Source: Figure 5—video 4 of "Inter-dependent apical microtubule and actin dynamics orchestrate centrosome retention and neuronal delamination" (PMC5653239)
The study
The authors film single labelled cells in living slices of chick embryo spinal cord, and use drugs and genetic tools to ask what microtubules and actin do as newborn neurons leave the neuroepithelium.

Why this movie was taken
It is the vehicle control for a test of whether the microtubule-depolymerising drug nocodazole is effective in this slice culture. Neural tubes were electroporated at stage HH10-12, incubated about 18 h and cut into transverse slices. Medium containing DMSO only, without nocodazole, was added at the start of imaging. Green is GFP-GPI, which marks the membrane of electroporated cells. Single panel, wide-field, deconvolved, maximum intensity projection. The caption gives one image every 10 min; the printed clock runs from 0 to 360 min. No scale bar is visible in the frames supplied, and they do not label which end is apical. The identification rests on the file name and caption; no label in the frames names the treatment.

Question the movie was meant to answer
How do labelled neural tube cells behave over several hours in vehicle alone, including any change in shape, position or number, as a comparison for drug-treated slices?

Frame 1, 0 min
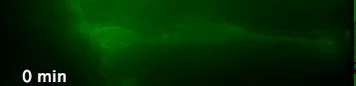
The neural tube wall is a pseudostratified epithelium in which each progenitor spans from the apical, ventricular surface to the basal surface. In this tissue generally, nuclei travel along these slender cells with the cell cycle, and mitosis occurs apically. A newborn neuron moves its cell body basally, keeps a thin apical process for a time, then sheds the apical tip and withdraws. Microtubules support the elongated processes and build the mitotic spindle, while cortical actin and adherens junctions hold and constrict the apical end. Nocodazole should therefore leave dividing cells stalled as rounded mitotic cells, besides any effect on processes; this slice receives only DMSO, so it tests whether cells keep their shape, enter mitosis and leave it again under culture and illumination.

At the start, GFP-GPI outlines membrane stretched across much of the wall. An oval cell body lies close to one tissue edge, and a broader labelled stretch beyond it tapers into a long, thin process ending in a small swelling near the opposite side, probably an endfoot or apical attachment. The membrane looks continuous and the process extended, without obvious blebbing. Whether the oval body and the process belong to one cell or to two overlapping cells is unclear in this projection. Polarity is also unsettled: a rounded body at a surface could be a progenitor nearing apical mitosis or a neuron settled basally.

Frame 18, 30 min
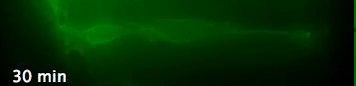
The cell body nearest the tissue edge is probably beginning to move inward along its process, as a nucleus does in interkinetic migration. The whole slice drifts, carrying the edge and the far tip together, so only relative positions count. On that basis the oval body has moved away from the edge, leaving a narrow membrane tail that still reaches it, and has changed from blunt to spindle-shaped by 20–30 min. A nucleus travelling inside an anchored cell would produce this, though a change in the overlap or focus of neighbouring cells could exaggerate it.

A second swelling, separated from the first by a narrow waist, is now clearer, which favours two bodies in line, probably two overlapping cells. The thin process stays continuous and its far tip remains compact and bright, so neither attachment loss nor withdrawal is evident. If that tip is apical, as its slender form suggests, the movement is apically directed; in other vertebrate neuroepithelia, such movement often relies on microtubules and dynein.

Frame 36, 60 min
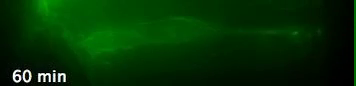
The two labelled cell bodies are changing shape while the long process stays intact, which suggests living, deformable cells rather than cells whose processes are collapsing. The waist between them fills in by about 50 min, and by 60 min the inner body bulges with a sharply outlined margin as the outer one broadens. Nuclear movement within the slender cells could do this, as could neighbours sliding over each other in projection.

The outer body again abuts the tissue edge and its narrow tail is no longer distinct, so my earlier reading of sustained inward migration is not supported. The edge itself tilts over this interval, so tissue deformation contributes.

At the far end, the bright tip now sits slightly farther from a separate, fainter spot, which was barely visible at 30 min. This could be slight withdrawal of the tip, but a second cell's ending or a shift in focus is equally possible; no detachment is actually seen.

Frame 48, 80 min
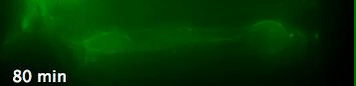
The inner cell sends its nucleus and cell body rapidly along the slender process toward the far surface, most likely the apically directed, G2 phase of interkinetic nuclear migration. Its bulge has advanced well along the process by 70 min and by 80 min forms a broad, rounded body around the bright tip. The other body stays near the opposite edge, so slice drift cannot explain the displacement. The labelled stretch left behind in mid-wall does not shrink to a fine trail: it stays several times thicker than the process was, so a third labelled cell body probably lies there and had been hidden by overlap.

This favours the far side being apical and the inner cell being a cycling progenitor. Such fast movement depends on microtubule motors in rodent cortex but on actomyosin in several shorter neuroepithelia, and blocking myosin II stops it in chick neural tube (PMC10609122); this movie does not show which acts here. Rounding suggests approaching mitosis, but no division is visible yet.

The bright tip and fainter spot keep nearly the same spacing, which weakens my earlier suggestion of tip withdrawal. The process disappears because the body fills it.

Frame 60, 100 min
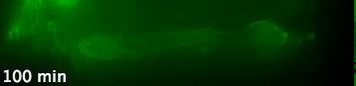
The inner cell's body stays near the far surface and becomes more compact. Its rapid travel has largely ended, so it is probably rounding up for mitosis after its apically directed nuclear migration. By 100 min its margin is tighter and more sharply curved on one side, and the bright tip has strengthened where it meets the surface-facing side of the body. That refines my last note: the tip now marks the body's edge rather than lying within it. In other neuroepithelia, cortical actomyosin rounds such cells while they keep an apical attachment, but the far side of the outline stays dim and blurred, so a complete sphere is not shown and a focus change could exaggerate the compaction. No furrow or paired daughters are visible.

A dim gap now separates this body from thick labelled membrane in mid-wall, which keeps the girth of a cell body rather than of a process. This supports a third labelled cell there. The inner cell's own basal process cannot be followed across the gap, which could mean strong thinning; loss of that process is not shown. The outer body broadens at 90 min, then looks more oval. The tip and the separate spot stay similarly spaced, so withdrawal remains unsupported.

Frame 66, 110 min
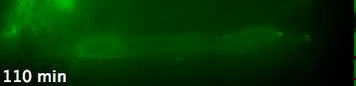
The inner cell loses its rounded shape and re-elongates along the apicobasal axis, its likely apical tip still in place. Between 100 and 110 min the compact body becomes a low spindle that tapers into the bright tip at one end and trails back toward mid-wall at the other. A progenitor leaving mitosis would do this: cortical tension relaxes and the cell, or two daughters, stretches out again as nuclei begin to move basally. About 30 min of rounding fits mitosis in this tissue, but no furrow or separate daughters are visible, and a division could fall between 10 min frames. The alternative is that my earlier reading of mitotic rounding was wrong and the cell only deformed or changed focus.

The tip shrinks to a compact point but keeps its spacing from the separate spot; both shift together, so detachment is not supported. The outer body stays at the opposite edge, with a blunter end, while neighbouring labelled tissue also deforms.

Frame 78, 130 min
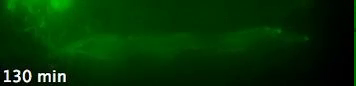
The inner cell continues to elongate after its rounded phase, and its bulk shifts back from the likely apical tip toward mid-wall, as expected if a nucleus, or the nuclei of two daughters, is moving basally after mitosis. The rounded shoulder beside the tip flattens by 120 min, and by 130 min a slim neck with two bright membrane spots replaces it. This fits the post-mitotic reading without proving it, since no separate daughters can be counted.

The separate far spot now joins the labelled membrane through a faint thin strand. It is therefore probably the ending of a real process, perhaps another cell's apical endfoot, and because it predates the rounding it need not belong to a new daughter. Its spacing from the tip barely changes, so retraction is still not seen.

At the opposite edge, the outer body goes from blunt to spindle-shaped and regains a tapering basal-side tail. The adjoining labelled tissue also reshapes, so stretching could contribute alongside the cell's own shape change.

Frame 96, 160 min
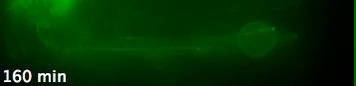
A labelled cell sends its body rapidly toward the likely apical surface already rounded up, most likely finishing G2 interkinetic nuclear migration as it enters mitosis. The basal-side body stretches into mid-wall by 140 min. By 150 min a sharply rounded body sits there, trailing a thin bright process back to the basal edge, and by 160 min it is near the apical tip, having crossed roughly 40% of the labelled wall, more than two of its own diameters, in one 10 min interval. This is probably the former outer cell, although its contact with other labelled membrane at 140 min leaves its identity uncertain.

The bright tip now ends a strand crossing the round body, while a faint cone links that body to the far spot, perhaps its own apical foot; the strand and tip would then belong to an overlapping cell. The basal process has dimmed but remains traceable through much of the wall, so its loss is not shown.

The outline here is far more complete than that of the compact body at 80–100 min, which leaves my earlier inference of mitosis around 100 min weaker though not excluded. Fast transport and a persistent process suggest the motility machinery still works in vehicle; no division is visible.

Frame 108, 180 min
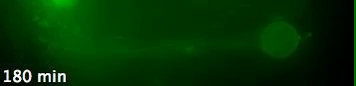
The rounded cell completes its run to the likely apical surface and stays there as a near-perfect sphere, as expected of a progenitor in or approaching mitosis. Most of the advance is over by 170 min, when the body fills the former cone leading to the far spot. By 180 min it has barely moved further, but its outline is more evenly round. In other vertebrate epithelia, cortical actomyosin and osmotic pressure drive this rounding. No furrow or second body appears.

At 170 min the body extends well beyond the bright tip, which still ends a thin strand running back through the wall. This weakens my earlier reading of that tip as the apical attachment; it may belong to an overlapping cell. By 180 min the strand has faded near the body, and two small spots lie just beyond its apical side, probably apical membrane. Whether the tip moved there, withdrew or left focus is unresolved. A faint mid-wall process persists.

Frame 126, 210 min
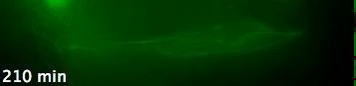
The rounded progenitor leaves its spherical state and has most likely divided, with its daughters re-elongating as their nuclei move basally. By 190 min the sphere has collapsed into a lens that tapers to the small apical spots, with a brighter inner zone bounded by extra membrane lines, as expected where two daughters overlap in projection. By 200 min a membrane line crosses the elongated body obliquely. The cell had been round for at least 30 min, since 150 min, which suits a mitosis that runs to completion. No furrow was caught, so division between 180 and 190 min is inferred; folds in one cell or a labelled neighbour could mimic it.

At 210 min a further profile bulges beside the lens where none stood at 200 min. It ends more than half a cell diameter short of the apical tip on which the others converge, near where the inner bright tip lay at 170 min, so it is more likely the body of another cell moving apically than a daughter. A thin bright process also runs back toward the basal edge again, as one trailed the travelling body at 150 min; it may belong to this newcomer, although refocusing or a daughter's process is possible.

Convergence on the tip suggests that apical attachment survives. Rounding and re-elongation both proceed in vehicle.

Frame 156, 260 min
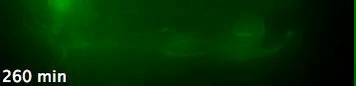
A labelled progenitor rounds for mitosis near the likely apical surface and appears to divide. The profile that bulged beside the tapering cells at 210 min becomes a sphere by 220 min and stays round through 250 min. By 260 min a bright membrane line crosses the rounded region close to the sphere's former midplane, with a dome on one side and dimmer labelled membrane on the other. This is probably the new boundary between daughters. It runs roughly along the apicobasal axis, as in the planar divisions common among neural progenitors. The second daughter is less secure than the first, because a dim labelled lobe already lay on that side from 230 min.

A second cell keeps its spindle-shaped body in mid-wall, while membrane, probably its apical process, bows around the sphere to the outer tip. The rounding cell probably pushes it aside, and no retraction is evident. The sphere's own brightest apical margin lies more than half a cell diameter short of that tip, as the bulge did at 210 min, so it is a separate cell with its own apical ending.

A newborn daughter would not normally re-enter mitosis this soon, which also argues that this cell is not a product of the division inferred at 180–190 min. That inference therefore still stands. The mid-wall spindle and the dim lobe could be its two daughters. Mitotic rounding, and probably cytokinesis, proceed in vehicle, here within about 40 min.

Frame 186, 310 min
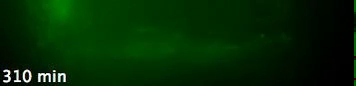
The rounded progenitor leaves its mitotic shape and its likely daughters re-elongate, their bulk withdrawing from the apical surface as expected when nuclei move basally after division. At 270 min two flattened profiles lie side by side near the tip, and a bright membrane strand runs from one toward mid-wall. This supports planar division at about 260 min, although an overlapping neighbour remains possible. By 280 min the profile carrying the strand has shrunk to a compact bright patch. By 290 min both rounded profiles have given way to a tapering membrane cone, and by 310 min most labelled membrane lies in mid-wall, slightly more basally than before.

A faint thin process still points toward the outer tip. A second, inner apical-side spot is distinct from 290 min. It lies where the rounded cell's apical margin was brightest before division and where the bright patch sat at 280 min, so it is probably the apical ending kept by a daughter rather than a new structure. It keeps its distance from the outer tip to within a fraction of a cell diameter, so retraction is not supported. Fading or focus loss blurs the margins, so daughter fates and attachments cannot be assigned. In vehicle, cells still round up and re-elongate late in the culture.

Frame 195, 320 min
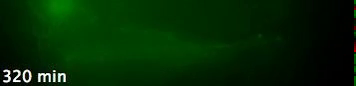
The labelled cells, including the likely daughters, stay elongated along the apicobasal axis, and their membrane spreads further toward the basal side. The two patches in mid-wall at 310 min have merged by 320 min into one broad wedge that narrows toward the likely apical side, with a faint margin now traceable nearly to the basal edge. Nuclei continuing basally after division would shift cell bulk this way, leaving slender apical processes behind. The wedge is diffuse, however, so several overlapping cells or a change in focus could produce the same outline.

The sharp strand at the wedge's apical end now stops slightly more basally, and the two apical-side spots shift the same way, the outer one more. This is compatible with tissue movement, a focus change or slight process shortening; one interval cannot distinguish them. The gap between strand and spots is very dim, so continuity is uncertain, but detachment is not shown. No new rounding or division is visible.

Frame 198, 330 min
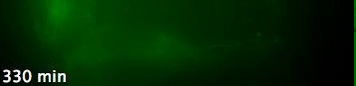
The labelled cells probably carry their nuclei in two separate bodies at different depths, each basal to its slender apical process. The broad wedge of 320 min gives way by 330 min to a peaked swelling in mid-wall and a more diffuse one nearer the basal edge, with dimmer membrane between them. Two daughters or overlapping cells whose nuclei are moving at different rates would produce this pattern, and it supports the earlier suspicion that the wedge held more than one cell. The strongly labelled neighbouring tissue near the basal edge also reshapes, so tissue deformation or a focus change may contribute.

On the apical side, the wedge's taper thins to a fine, faint strand that can now be followed, with gaps, almost to the outer spot. This favours a persisting process over the shortening I considered at 320 min. Both spots again shift slightly basally, the outer one more, but too little to establish withdrawal. No cell rounds or divides here.

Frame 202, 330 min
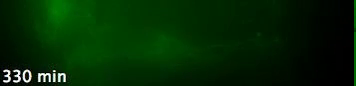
The labelled cells show no biological change here, because the clock stays at 330 min and both frames appear to show the same recorded time point. The mid-wall swelling, the more diffuse body nearer the basal edge and the two apical-side spots all keep their positions, so nothing can be added about nuclear movement, division or withdrawal.

The fine apical strand looks a little more continuous now, but its visibility varies between repeats of this one time point, so this is video encoding rather than growth of the process. The gaps I noted in it are therefore weak evidence for a break, and the strand's reach toward the outer spot is equally uncertain. A persisting thin apical process remains the likeliest reading.

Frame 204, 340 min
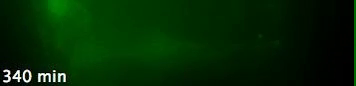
The labelled cells remain elongated across the wall, but the two bodies I separated at 330 min blend again into one broad, diffuse band running from mid-wall toward the basal edge. Nuclei sliding past each other within overlapping cells could do this. Because the pattern has now switched between split and merged several times since 310 min, however, overlap and focus are at least as likely, and my reading of two bodies migrating at different rates is weakened.

The band still narrows toward the likely apical side, but the fine strand beyond it has almost vanished. Both apical-side spots persist and shift slightly sideways without moving further basally, so the small basal displacement at 320–330 min does not develop into withdrawal. The neighbouring labelled tissue near the basal edge also moves and reshapes, pointing to continuing slice deformation. The strand has probably thinned or left focus; detachment is not shown. No cell visibly rounds or divides.

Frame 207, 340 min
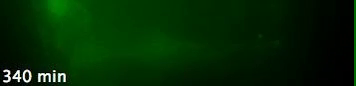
The labelled cells show no biological change here: the clock stays at 340 min and the frames repeat one recorded time point. The elongated band, the two apical-side spots and the neighbouring labelled tissue near the basal edge all hold their positions, so there is nothing new to say about nuclear movement, division or withdrawal.

The repeats do temper my last note. A faint mid-wall swelling and a more diffuse basal-side one can still be told apart within the band, so the merging is incomplete and two overlapping cells remain possible. Traces of a fine strand also still lead toward the outer apical spot, though their visibility varies slightly with video encoding. A thin apical process therefore probably persists, and its apparent near-loss at 340 min is weak evidence for either thinning or detachment.

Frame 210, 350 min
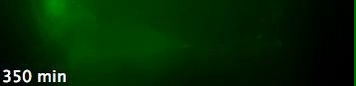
The labelled cells gather most of their membrane into a single cone that is broad toward the basal edge and tapers to a sharp point in mid-wall. This is the shape expected where cell bodies on the basal side narrow into a thin apical process. At 340 min the band ended diffusely, but by 350 min its margins converge on a small bright point, probably membrane crowded at the neck of the process or seen edge-on there. The separate bodies I proposed at 330 min can no longer be told apart, so overlap or focus better explains that split.

Beyond the point, the strand is almost too dim to follow. Both apical-side spots fade but stay nearly in place, so they do not travel with the cone. A thinned process, or membrane left behind by a withdrawing one, could look like this, and no break or retraction is seen. The neighbouring basal tissue shifts again, so slice deformation contributes. No cell rounds or divides.

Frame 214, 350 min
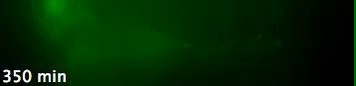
The labelled cells show no biological change here: the clock stays at 350 min, and the frames repeat one recorded time point. The cone of membrane, the bright point at its apical end, both apical-side spots and the neighbouring tissue near the basal edge all hold their positions, so nothing new can be said about nuclear movement, division or withdrawal.

The cone's taper and bright point persist through the repeats, so that shape belongs to the recorded image, although it could still come from several overlapping cells. Beyond the point, the faint trace toward the apical spots is no stronger than the video encoding noise. The dimness I noted there therefore cannot distinguish a thinned apical process from a lost one, and the apparent fading of the two spots is equally weak evidence that apical membrane is being lost.

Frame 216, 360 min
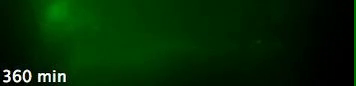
The labelled cells stay elongated at the end of the movie, but the sharp cone of 350 min does not last. By 360 min its bright point is gone and the membrane tapers diffusely toward the likely apical side, reaching about as far as before or slightly further. I had read that point as the neck of a process, but it was more likely a passing overlap or focus effect.

The bright neighbouring tissue near the basal edge and the inner apical-side spot shift sideways together, so the slice itself is moving. The inner spot is clearer while the outer one has almost vanished, which probably reflects focus or fading; neither membrane loss nor apical withdrawal is shown.

No cell rounds or divides here. Over six hours in vehicle, cells moved their bodies apically, rounded and re-elongated, with probable divisions near 180–190 and 260 min. Rounded cells left that state within tens of minutes, which is the useful comparison for nocodazole, but the dim late frames cannot settle whether apical attachments persist.

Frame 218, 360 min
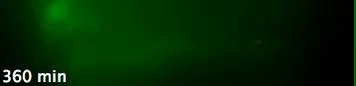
The labelled cells show no biological change here: the clock stays at 360 min and the frames repeat the last recorded time point. The diffuse membrane taper, the inner apical-side spot and the bright neighbouring tissue near the basal edge all hold their positions, so nothing can be added about nuclear movement, division or withdrawal.

The faint end of the taper and the trace where the outer spot lay differ slightly between repeats, at the level of video encoding. My last note's suggestion that the taper reached slightly further apically is therefore unsupported, and the outer spot's near-disappearance remains weak evidence for any loss of apical membrane. The persistent inner spot probably marks an apical ending, but no continuous process can be followed to it, so whether it still belongs to one of the elongated cells stays open.

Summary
Neural tube progenitors span the wall from apical to basal surface, and in this tissue their nuclei generally move apically before mitosis and basally afterwards. GFP-GPI shows only membrane, so nuclear position is inferred from body shape, and apical identity from behaviour. At 0 min, labelled membrane stretched across the wall with a body near the likely basal edge. One body moved to the likely apical side by 80 min, became compact by 100 min and re-elongated by 110–130 min, without visible division, while thick labelled membrane left in mid-wall suggested a third cell. A second was spherical in mid-wall at 150 min, crossed about 40% of the wall by 160 min, was spherical at the apical side at 180 min and by 190–210 min had become overlapping elongated profiles; it probably divided at 180–190 min. Another cell, with its own apical ending, was spherical from 220 to 250 min and probably divided at 260 min, when a membrane line crossed the sphere near its midplane. The likely daughters re-elongated by 290–310 min. Labelled membrane then lay in mid-wall and basally until 360 min, increasingly diffuse, with two apical-side spots remaining, the outer one almost gone at the end.

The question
The movie largely answers this. In vehicle, labelled cells stayed elongated across the wall, moved bodies apically within tens of minutes (60–80 and 140–170 min), rounded (150–180 and 220–250 min) and re-elongated (110–130, 190–210 and 270–310 min). Each clear sphere lasted at least 30 min and was lost by the next 10 min image. Cell number probably rose by two divisions, at 180–190 and 260 min, but overlap prevents a reliable count. The comparison is informative: in the study's nocodazole movie of GFP-GPI cells (Figure 5—video 3), a cell rounds at the apical side by 50 min and is still spherical at 240 min, as expected of a spindle-dependent mitotic stall. That is one cell per condition, and membrane label alone does not show spindles or chromosomes. That cell also reached the apical side with drug present, although before the drug need have acted fully. No clear detachment or process withdrawal was seen here, although dim frames after 310 min cannot exclude it. Slice drift makes absolute positions unreliable. Neuronal identity, and therefore delamination, was not established.

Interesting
1. At 240–260 min, a thin process bowed around the rounded cell yet still reached the outer tip. Mitotic rounding may push neighbouring apical processes aside without detaching them. Moderately sure of the bowing, less so of the cause. Test: two-colour mosaic membrane labelling, with rounding blocked or a neighbour ablated.

2. The body at 80–110 min reached the apical side and became compact, then re-elongated without a visible furrow or countable daughters, and its outline was never as complete as the sphere at 160–180 min. It may have divided between frames, or moved apically without dividing. Low confidence in either. Test: membrane plus histone reporter in three dimensions every 1–2 min.

3. Two apical-side endings, roughly half to two-thirds of a rounded cell's diameter apart, can be found in most images, including 310–360 min when no continuous process could be followed to them. The inner one matches the apical margin of the cell that rounded at 220–250 min. They could be endfeet on very thin processes, or membrane left behind by withdrawing cells; in the study's Neurog2 vehicle movie (Figure 5—video 1) a process does draw back and leave its tip behind. Fairly sure the inner spot persists; its late connection is open. Test: label ZO-1 or N-cadherin with the membrane, use brighter confocal imaging, and fix the slice afterwards to trace continuity.

